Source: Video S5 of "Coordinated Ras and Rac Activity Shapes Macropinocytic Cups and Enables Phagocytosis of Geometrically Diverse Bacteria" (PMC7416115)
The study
The authors work on the amoeba Dictyostelium discoideum and ask what RGBARG, a protein with RCC1, RhoGEF, BAR and RasGAP domains, does when cells take up fluid and particles. They disrupted its gene, rgbA, in the laboratory strain Ax2.

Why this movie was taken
Engulfment and migration use much of the same machinery, so migration was tested too. Cells crawl under agarose in a gradient of folate, a chemoattractant that diffuses from a nearby well. Left panel: Ax2, the parent strain. Right panel: RGBARG−, the knockout. High-magnification DIC (transmitted light), with no fluorescent marker. The printed clock runs from 0 to 488 s over 245 frames, so about 2 s per frame. No scale bar is visible and none is stated; the direction of the gradient in the frames is not stated.

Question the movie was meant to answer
How do the shape, protrusions and movement of cells without RGBARG compare with those of the parent strain during migration to folate?

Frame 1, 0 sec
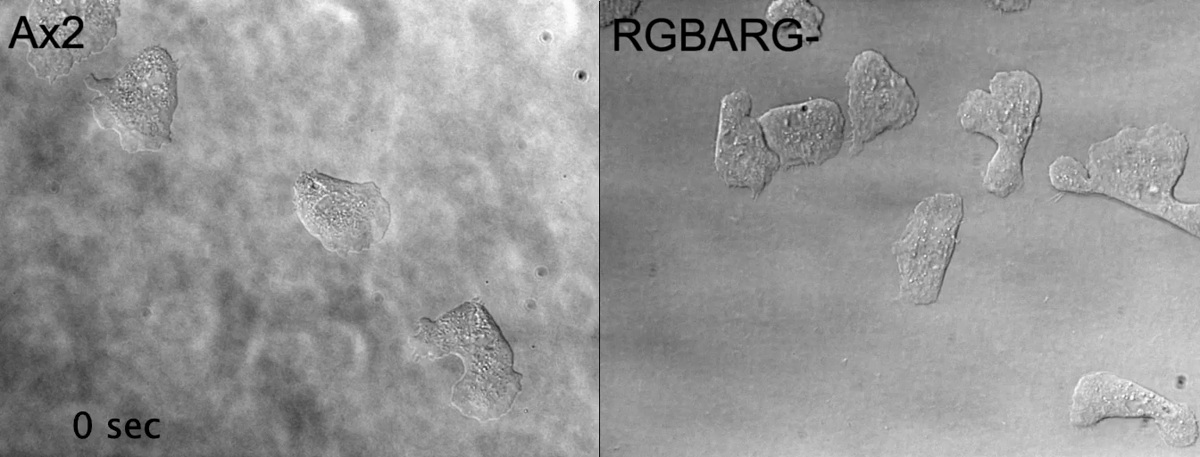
Folate-seeking *Dictyostelium* amoebae crawl here beneath agarose, which squeezes them into thin sheets. From other work, a G-protein-coupled receptor senses folate and signals through Ras and Rac to Arp2/3, so branched actin pushes the front out while myosin II contracts the rear and sides. Similar Ras and Rac patches build the cups that engulf fluid and particles. RGBARG's domains suggest that it could activate a Rho-family GTPase such as Rac while switching Ras off, perhaps at membranes through its BAR domain. Its loss might therefore alter where protrusions form and how large they grow. Ax2 itself lacks the RasGAP NF1, so the parent already has raised Ras activity.

At the start, cells of both strains are flattened and packed with granules and vesicles. Ax2 cells are mostly broad fans with thin, organelle-poor margins, probably actin-rich lamellae, although one is bent around a deep concavity. Knockout cells are more varied: several are compact, but others have lobes joined by narrow necks or long extensions, as if more than one region had protruded. Fine spikes on some knockout edges could be filopodia or retraction fibres. Two knockout cells touch, which may shape their borders. One frame cannot show direction or speed, and these few cells do not yet establish a strain difference.

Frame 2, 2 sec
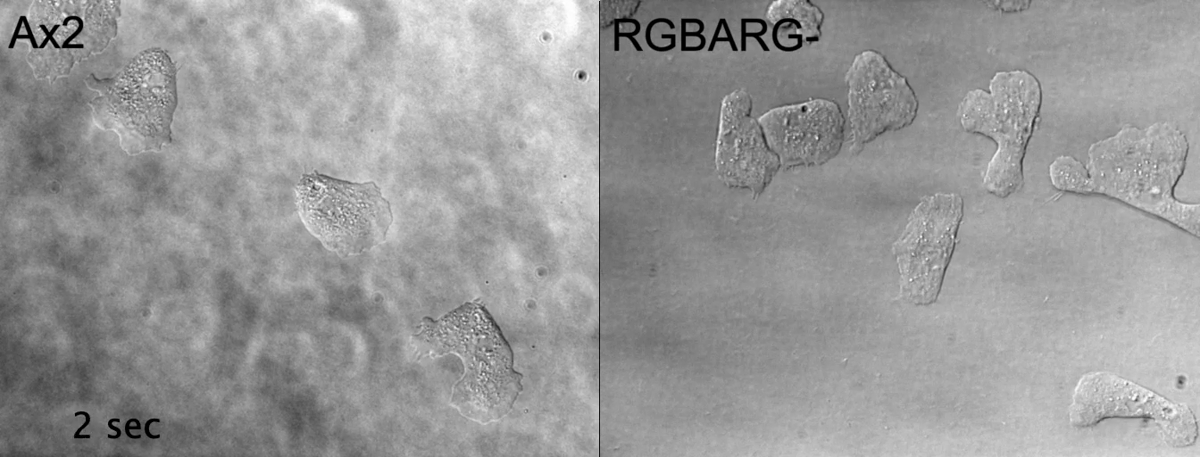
Neither strain visibly remodels in these 2 s: each cell keeps its outline, including the deep concavity in one Ax2 cell and the narrow-necked lobes of the knockouts. Any differences along the thin margins are too small to call protrusion or retraction. This stillness does not mean that the actin cortex is idle. In other work, *Dictyostelium* fronts typically advance at roughly 0.1–0.2 µm per second, so even an active edge would move only a fraction of a micron, while the actin inside it could already be turning over. Front and rear still cannot be assigned, and the strains cannot yet be compared for speed or for how long their protrusions last.

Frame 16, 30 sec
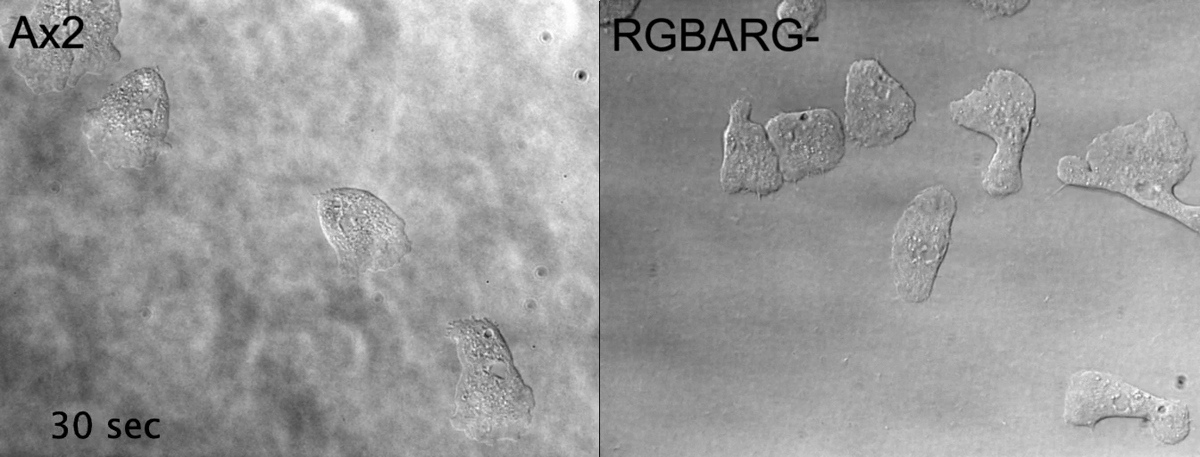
Ax2 cells now show a working front and rear. The middle and lowest cells advance behind the thin, organelle-poor margin facing away from their granular, spiky ends, which are drawn in behind. This supports the earlier reading of those margins as actin-driven lamellae and identifies the spikes as probable retraction fibres. In the lowest cell, the spiky side lobe withdraws steadily and its concavity opens into a nearly straight flank, so competing extensions resolve into one axis, probably through myosin II contraction of the losing lobe. A dark round body appears near its rear by 16 s and enlarges, probably a filling contractile vacuole; a smooth, granule-free oval further forward is more likely the nucleus.

Knockout cells are not inert, but they mostly remodel in place. The three-lobed cell fills its upper notch and pushes a side lobe into a point, yet keeps its narrow-necked opposite lobe; one neighbour pulls in a short trailing edge. Slower resolution of rival protrusions without RGBARG is one possible reading, but 28 s and an unknown gradient direction cannot establish it.

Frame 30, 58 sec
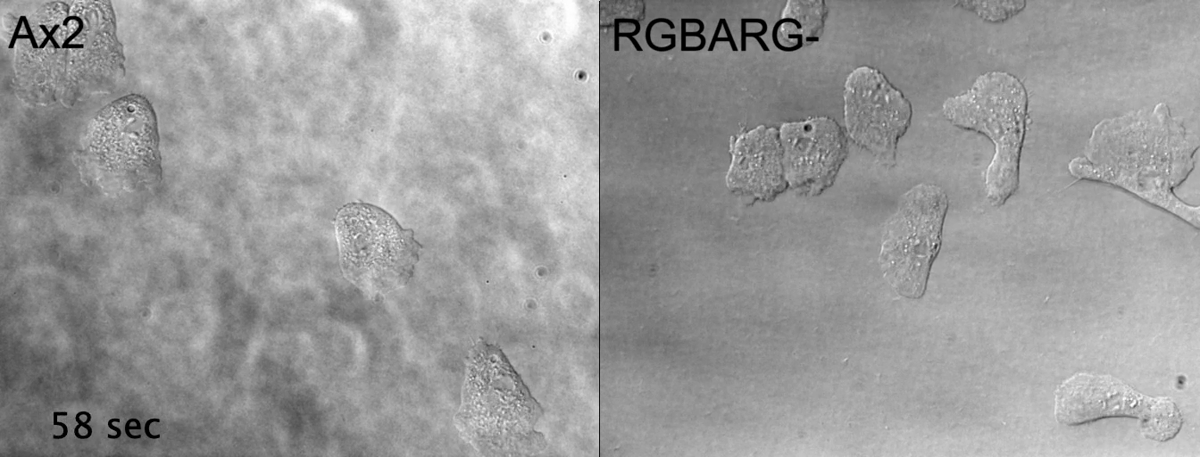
Ax2 cells keep one stable axis. The visible cells all shift the same way, their granular rears drawn in behind thin fronts, so this shared heading is probably up the folate gradient. The lowest cell pulls its ragged rear into a taper, consistent with myosin II contraction behind a persistent actin-driven front. The dark round body at its rear swells until about 44 s and shrinks to a trace by 58 s, probably a contractile vacuole emptying, while its smooth oval, the likely nucleus, stays.

One knockout cell withdraws its narrow lobe within about 10 s, leaving a stub with fine, probably retraction, fibres. This weakens my suggestion that rival protrusions resolve slowly without RGBARG: rear contraction can clearly work. Its two nearest neighbours push thin, irregular margins roughly the way Ax2 travels, but gain little ground. The three-lobed cell meanwhile keeps and lengthens its necked lobe while its pointed side lobe extends. Protrusive activity is therefore present but split among sites, perhaps from poorly confined Ras or Rac signalling, although cell contact may contribute.

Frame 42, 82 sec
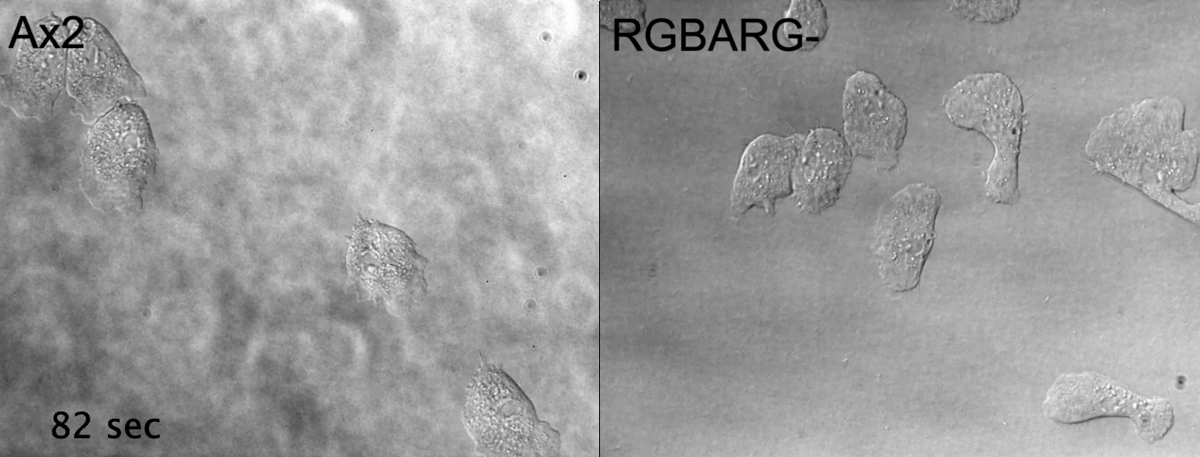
The knockout can polarise: the two touching cells without RGBARG both shift roughly the way Ax2 travels. Their ragged rear edges round up, fine retraction fibres remain behind one cell, and thin irregular fronts advance, by a little over half the distance covered by the middle Ax2 cell if both panels share a scale. They are slower than Ax2 here, but they are directed. A dark round body in one of them vanishes within 4 s, perhaps a contractile vacuole discharging.

Other knockouts lack that heading. One swallows its remaining stub in about 8 s, again showing effective retraction, while the three-lobed cell broadens its pointed side lobe into a blunt one yet keeps its neck. The dumbbell cell travels sideways to the others' path, broad lobe first, about as fast as the touching pair, so it too has a front and a rear. Without RGBARG, then, the motor works, but speed is lower and headings vary among these few cells, perhaps through altered Ras or Rac activity. Ax2 cells keep their heading, with spiky rears and thin fronts.

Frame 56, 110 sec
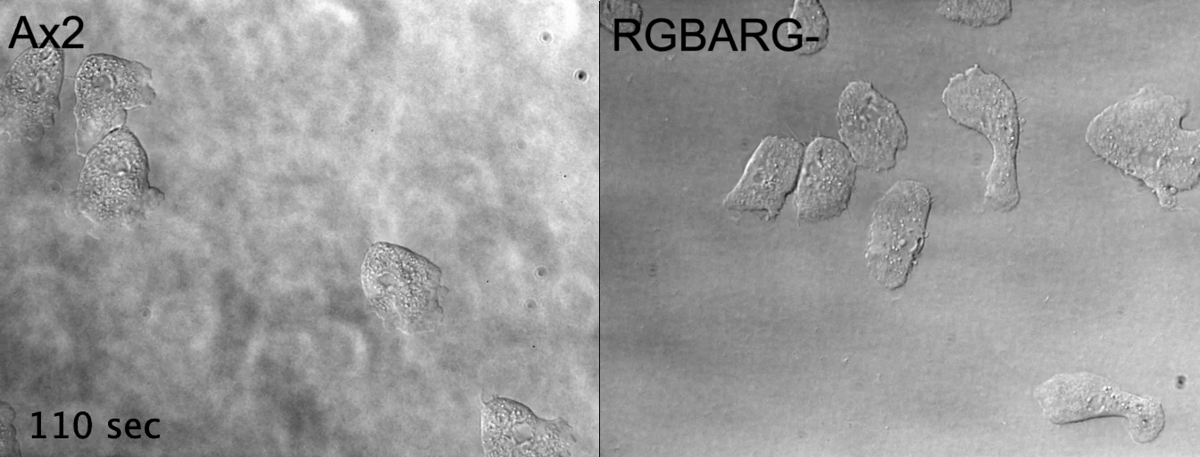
An Ax2 cell in the upper cluster shows that the parent can also split its front. It runs into the rear of the cell ahead and, instead of stopping, sends one thin lobe along that cell's flank while another spreads away on the other side. A physical obstacle, not a signalling fault, probably divides the actin-driven edge here, so forked shapes alone are weak evidence for loss of RGBARG. Its former neighbour pulls away, and the blocking cell keeps advancing while a small side pseudopod forms near its front. The middle cell draws in its spiky rear and moves on.

Over these 28 s the touching knockout cells shift less than Ax2, while a cleft opens between them. The knockout farthest from them collapses its long tail to a spiky stub, mostly after 100 s, so even large extensions can retract. The three-lobed cell loses a shoulder and becomes club-shaped but keeps its neck, and the dumbbell creeps on its own course. Slower net progress and divergent headings fit poorly coordinated protrusion, although few cells are sampled.

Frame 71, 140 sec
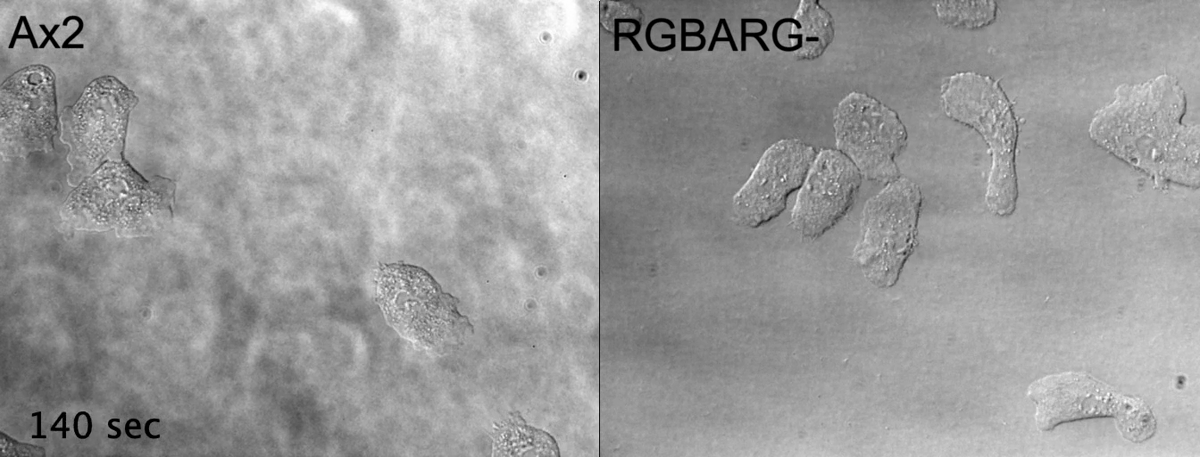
Ax2 resolves its obstacle-split front: the follower in the upper cluster steadily draws its far side lobe back to a small stub, while the thin lobe along the leader's flank widens. Competition for actin machinery plus myosin II contraction could decide the winner. The leader's small side pseudopod grows into a broad lamella, so its front becomes wide while its rear tapers against the follower. The cell beside them advances with a sharply outlined clear space swelling at its rear, probably a filling contractile vacuole. The middle cell narrows and swings its axis sideways.

Knockouts still gain less ground. The touching pair shifts modestly the same way, one member becoming bean-shaped as its ragged edge smooths, and their neighbour moves up close. The club-shaped cell draws in its broad end while its necked lobe edges forward, so that lobe may be leading rather than an unresolved rival, as I had implied. The dumbbell keeps its neck and sideways course. Narrow, persistent lobes contrast with Ax2's broad fronts, but cell contacts and small numbers limit the inference.

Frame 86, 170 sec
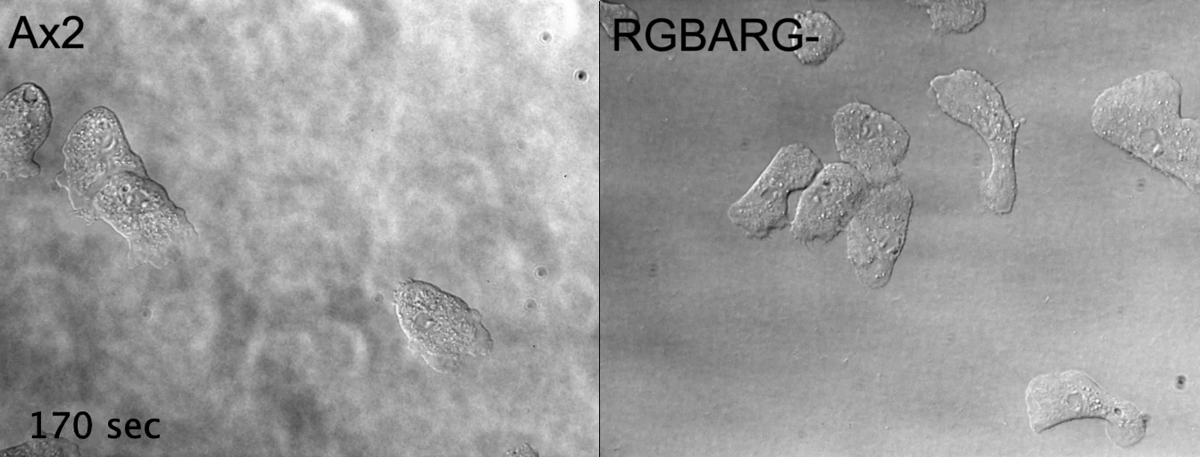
Ax2 cells change direction by moving the active part of a broad front. The upper-cluster leader draws in one side of its wide lamella, leaving fine, probably retraction, fibres, while the other side keeps protruding, so the cell swings onto a diagonal course like the middle cell's. The follower loses its far-side stub within about 15 s but stays pressed against the leader, its thin front spread across that cell's rear and flank. One lobe has therefore won, though contact still shapes it. The clear space at the rear of their neighbour persists without obvious emptying, which a slowly filling contractile vacuole or a macropinosome could explain.

Knockouts keep protruding with little travel. The club-shaped cell extends its broad end away from the Ax2 course while its necked end barely moves, so my suggestion that the necked lobe leads now looks wrong. The dumbbell's small lobe shrinks as the broad one fills out, consistent with contraction driving cytoplasm forward. Four neighbours crowd together, so obstruction as well as altered Ras or Rac signalling may limit their progress.

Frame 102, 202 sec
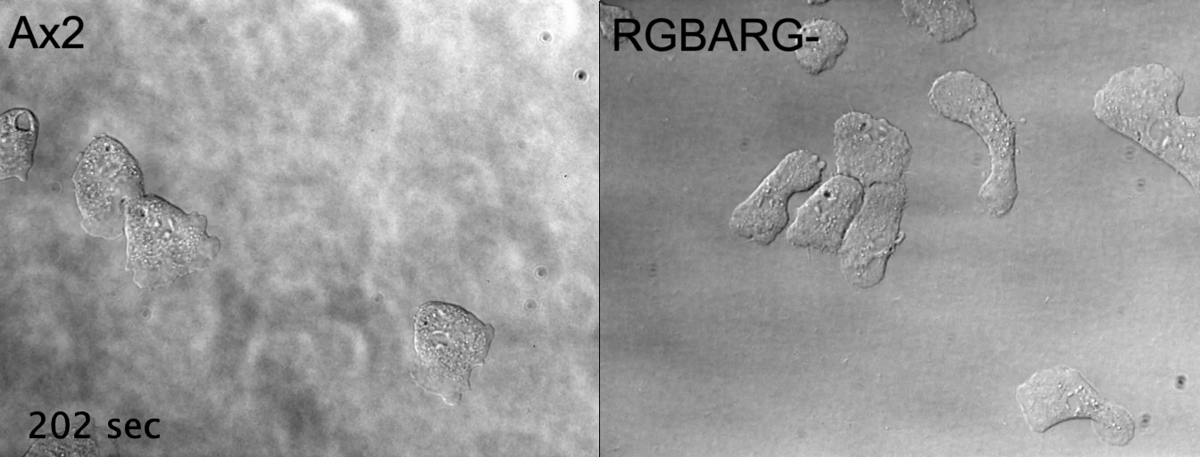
Ax2 cells are steering back toward their shared heading by moving protrusion within the front, without building a new one. The upper-cluster leader spreads its narrow diagonal front into a broad, scalloped lamella, while the middle cell rounds its former rear and extends a thin lobe down the common path. The leader and follower also separate to a narrow contact. As space opens, the follower stops wrapping the leader's flank and forms its own thin front beside it, supporting obstruction as the cause of its earlier split. The sharply outlined space at their neighbour's rear has kept enlarging for over a minute. Contractile vacuoles last 101–118 s on average in water (PMC7262877) and gather at the rear of streaming cells (PMC9344532), so a filling vacuole remains at least as likely as a macropinosome.

Knockouts remain active but travel only about a quarter as far as the middle Ax2 cell. The four neighbours pack together along straighter borders; only one pushes a smooth, blunt lobe clear of the group, below a ragged side. Crowding cannot explain the isolated club-shaped cell, which keeps its neck and barely moves. The dumbbell moves on, broad lobe first, and a dark round body in its neck disappears after about 192 s, probably a contractile vacuole discharging.

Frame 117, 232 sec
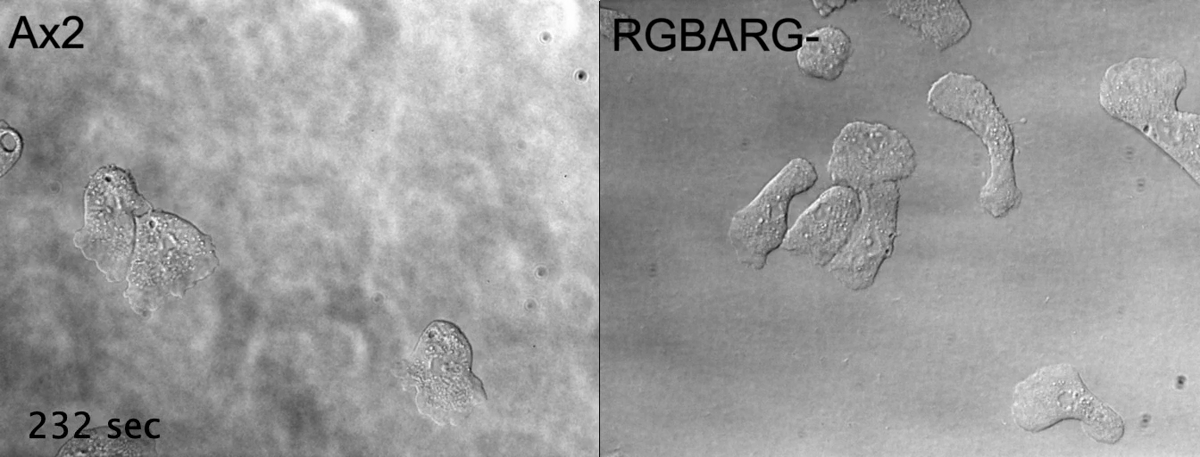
Ax2 cells are translocating as whole units, with the rear drawn in as the front spreads. In the upper cluster the follower gains on the leader. It narrows its spiky rear and slides a thin, scalloped lamella along the leader's flank, so their brief near-separation is replaced by a long shared border. Only a small lobe catches behind the leader, so contact need not split the front when there is free space to one side. The leader pulls in its side projection and protrudes along the common heading. The middle cell also tapers its rear as its lamella broadens, probably through myosin II contraction behind Arp2/3-driven spreading.

Knockouts reshape more than they advance. Within the packed group, one member widens across its neighbours and another narrows at one end while pushing out a small point at the other. The isolated club keeps its neck almost in place and the dumbbell only creeps. Two cells near the upper edge do shift modestly along the Ax2 heading, so directed movement is reduced in this sample rather than absent. A dark body in one packed cell disappears by about 216 s, probably a contractile vacuole discharging.

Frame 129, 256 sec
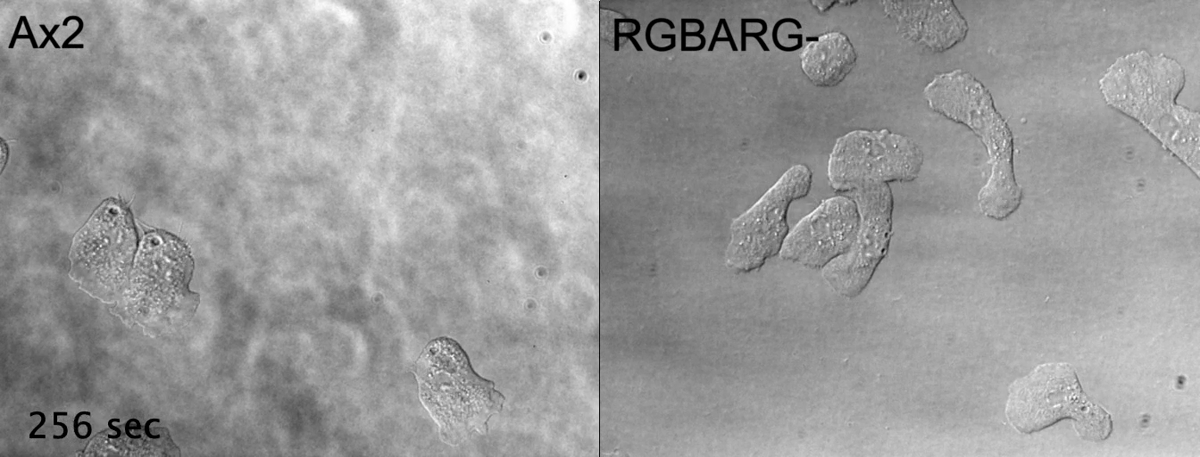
The Ax2 follower has drawn level with its leader by contracting its rear faster than the leader does: its rear moves forward about a third of a cell length while the two scalloped fronts spread almost abreast. The small lobe caught behind the leader shrinks to a fine strand between their rears, probably a retraction fibre or residual cell-cell attachment. The leader meanwhile draws in its outer flank, leaving hair-like fibres, but keeps protruding in front. Spreading at the front and withdrawal at the sides are thus coordinated, presumably through Arp2/3 actin and myosin II. The middle cell smooths one spiky flank and moves on.

Knockouts again redistribute protrusion with little advance. One packed cell stretches crosswise to the Ax2 heading, like a mushroom cap over the separate cell it abuts. The neighbour may be blocking it, but a transversely broad front may also be how these cells migrate: in a low-magnification movie of the same strains, knockouts travel broadside, about 1.7 times wider than long, whereas Ax2 cells are about as wide as long. The uncrowded club still barely moves, while the dumbbell moves on and draws in its small lobe, so slow progress is not simply failed retraction. A dark body disappears from the large cell at the field's edge after 252 s, probably another contractile vacuole discharging.

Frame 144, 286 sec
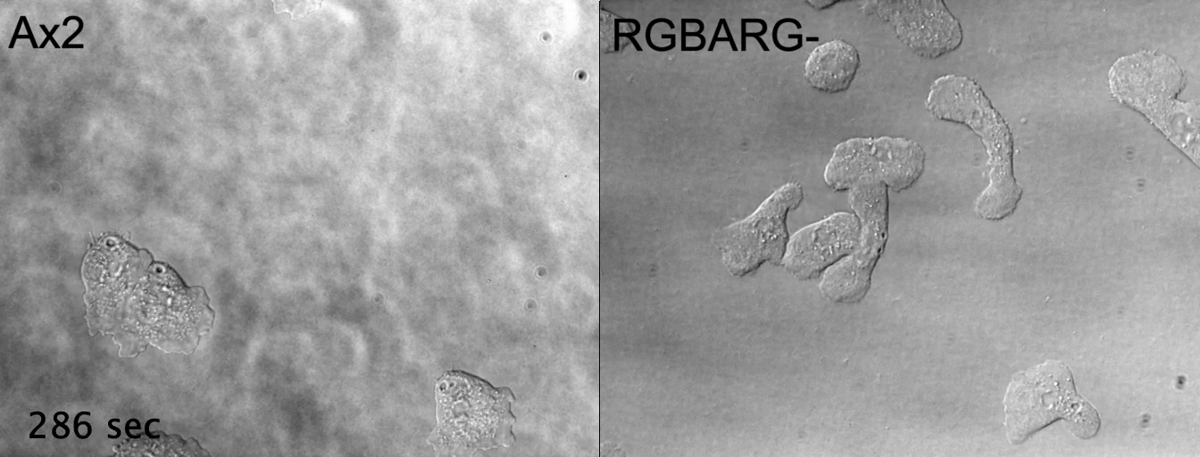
Both Ax2 neighbours keep travelling while pressed side by side, so the contact is not arresting either of them. Their rears advance by similar steps, roughly a quarter of a cell length, and their thin scalloped fronts line up into almost one edge. The sharp border between them fades, perhaps because one lamella slips over the other; separate rears argue against fusion. The strand across their rear notch is drawn in. The middle cell squares off its rear and broadens, with an increasingly jagged margin on one flank, yet moves on as far.

Knockouts gain less ground. The isolated club hardly moves, again without crowding. The dumbbell keeps its sideways course at its usual pace: its broad, granule-poor lobe leads, with one corner reaching along the Ax2 heading, while granules, a dark vacuole and the small lobe gather behind and the cleft between the lobes deepens. It is therefore polarised, though not in the Ax2 direction. In the packed group, the mushroom-cap cell remains spread above its narrower stem neighbour, and an outer member draws in its slender lobe. Protrusion and retraction both occur without RGBARG, but yield little translocation in most of these cells.

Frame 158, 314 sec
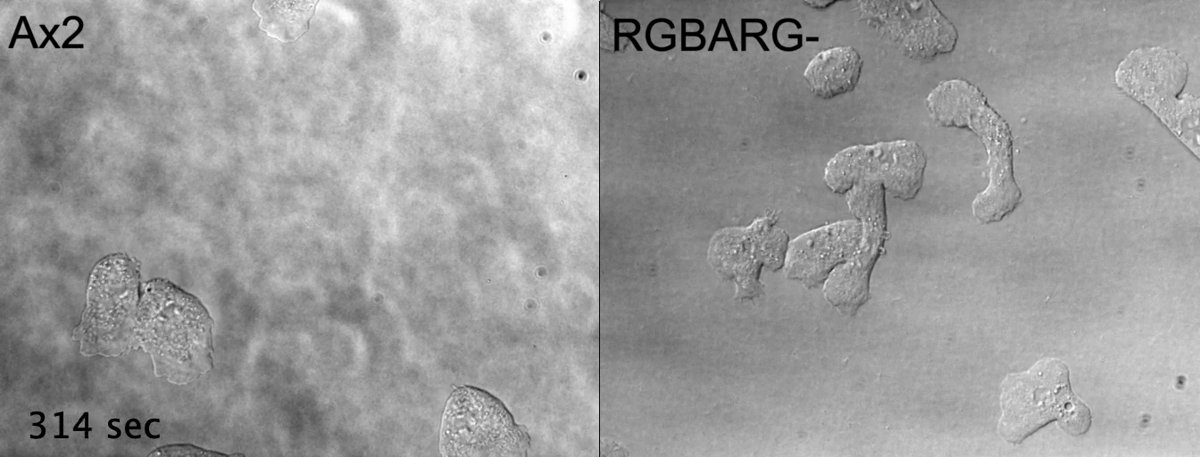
The paired Ax2 cells separate from the rear while the leader pulls ahead again. A cleft opens between their granular ends, which confirms two unfused cells. The leader extends its thin lamella about as far as its rear advances, whereas the follower's front barely gains and its rear still draws in, so it shortens and sheds its spikes. Dark round bodies at both rears vanish, the leader's within 4 s and the follower's between about 296 and 300 s; these are probably contractile vacuoles discharging, and a small dark spot in the leader's rear from 310 s could be refilling. The middle cell smooths its jagged flank into a taper and moves on.

Among the knockouts, the outer packed cell collapses its slender lobe to a spiky stub while a narrow new lobe grows on the opposite side, roughly along the Ax2 heading. This looks like repolarisation with working retraction, and it carries the cell's centre forward by about a fifth of its length, close to the Ax2 pace for this short spell. The mushroom-cap cell persists above its stem neighbour, whose body has thinned and carries fibres along one edge, and the uncrowded club still hardly moves.

